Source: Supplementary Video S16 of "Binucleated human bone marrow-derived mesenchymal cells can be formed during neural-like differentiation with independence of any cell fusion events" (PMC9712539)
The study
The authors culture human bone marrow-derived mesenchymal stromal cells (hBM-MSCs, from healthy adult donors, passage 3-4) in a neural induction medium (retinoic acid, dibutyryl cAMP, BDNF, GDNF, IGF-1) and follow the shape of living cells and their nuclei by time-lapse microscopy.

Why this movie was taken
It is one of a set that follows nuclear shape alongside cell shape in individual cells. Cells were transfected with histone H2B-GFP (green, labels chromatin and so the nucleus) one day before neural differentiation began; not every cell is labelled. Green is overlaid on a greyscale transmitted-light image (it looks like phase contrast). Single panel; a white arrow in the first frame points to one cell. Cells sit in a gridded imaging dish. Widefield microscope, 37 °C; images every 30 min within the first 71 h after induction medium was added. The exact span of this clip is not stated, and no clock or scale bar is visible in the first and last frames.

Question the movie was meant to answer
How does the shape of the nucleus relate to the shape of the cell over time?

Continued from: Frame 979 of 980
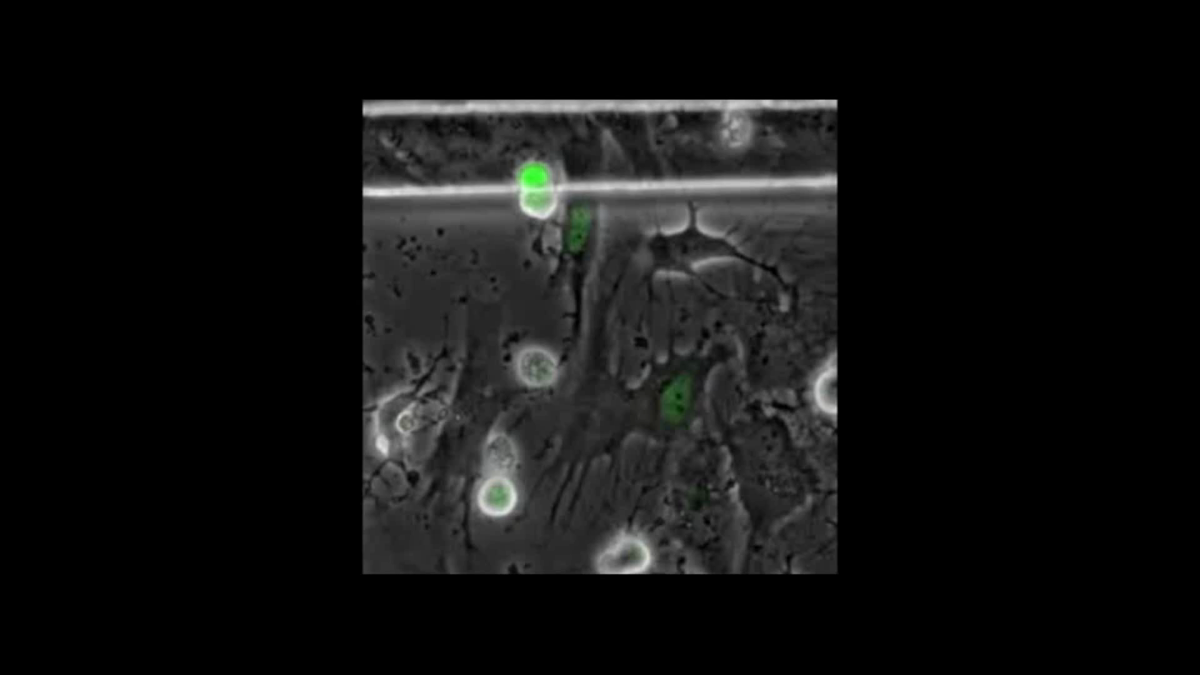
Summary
Cytoskeletal forces and nuclear stiffness together shape each nucleus, and cell spreading changes that balance. At frame 1 the stromal cells are partly retracted, with mostly oval interphase nuclei. By frame 77 most have rounded up, leaving thin residual processes. From about frames 135 to 610 many compact cells stay active: nuclei indent, recover, move to the margin and, in two cells, circulate around it. Processes that stay in place while nuclei pass them favour movement inside the cell, by shifting actomyosin or microtubule motors, over whole-cell rotation. One unlabelled cell respreads by about frame 393. From about frame 600 the right-hand cell moves, then respreads within about an hour near frame 670. The marked cell has respread by frame 719 and later migrates to the grid line. In both, the H2B-GFP outline enlarges roughly 1.6- to 1.8-fold, as expected if the nucleus flattens; the signal then fades for hours without further enlargement, so bleaching or loss of reporter probably contributes. Other cells follow singly, some stay round, and several shrink, break down or vanish, including the tapered cell. No labelled nucleus visibly divides. The clip holds 118 different images, each shown for about eight frames, so it spans about 58 h at 30 min per image; when it starts after induction is unknown.

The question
This movie answers the question partly. Nuclear shape is linked to cell shape, but loosely and differently in each cell. Spread cells hold broader nuclei (right-hand cell, frames 719 and 979), and a narrowing cell can lengthen its nucleus (frame 611). Rounded cells, however, contain beans, caps, teardrops and clefted nuclei (frames 335 and 493), so rounding the cell does not round the nucleus. The grid-line cell keeps its waist through most changes of body shape, and the marked cell keeps paired ovals for about 17 h after respreading, whereas in a companion movie (Video S15) a single deformed nucleus gradually returns to a smooth ellipse. Nuclear form before respreading therefore matters too. There is no uninduced control here; in a related study, uninduced cells did not change nuclear shape [PMC10848534]. Few labelled cells, flat projection and half-hourly sampling limit what can be said about fast steps and causation.

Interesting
First, two neighbouring compact cells circulate their nuclei in opposite directions (frames 377–611). The right-hand nucleus makes about seven laps between frames 251 and 593, typically in two to two and a half hours each with one long pause; the tapered cell's takes five hours or more. Each cell may set its own rotational polarity. I am fairly sure of the movement, not of its mechanism; a few steps are nearly half a turn. Imaging every few minutes with actin, microtubule and centrosome markers, plus blebbistatin, dynein inhibition or dominant-negative KASH, would separate cortical flow from motor pulling.

Second, the marked cell's cleft, present for many hours in the compact state, resolves into two smooth ovals on respreading, without visible condensed chromosomes (frame 719). They could be lobes of one nucleus, a form with nucleoplasm between the lobes in related cells [PMC10848534], or two touching nuclei; this movie cannot choose. Confocal stacks with a lamin marker, and bleaching a soluble nuclear protein in one oval, would test continuity.

Third, the grid-line cell holds most of its H2B-GFP in a ball pivoting on a lasting waist, partly out of the focal plane. Related cells make nucleus-filled protrusions almost devoid of actin filaments [PMC10848534], so this may be one; a large bleb or partial extrusion is also possible. Membrane, lamin and viability markers with three-dimensional imaging would tell.

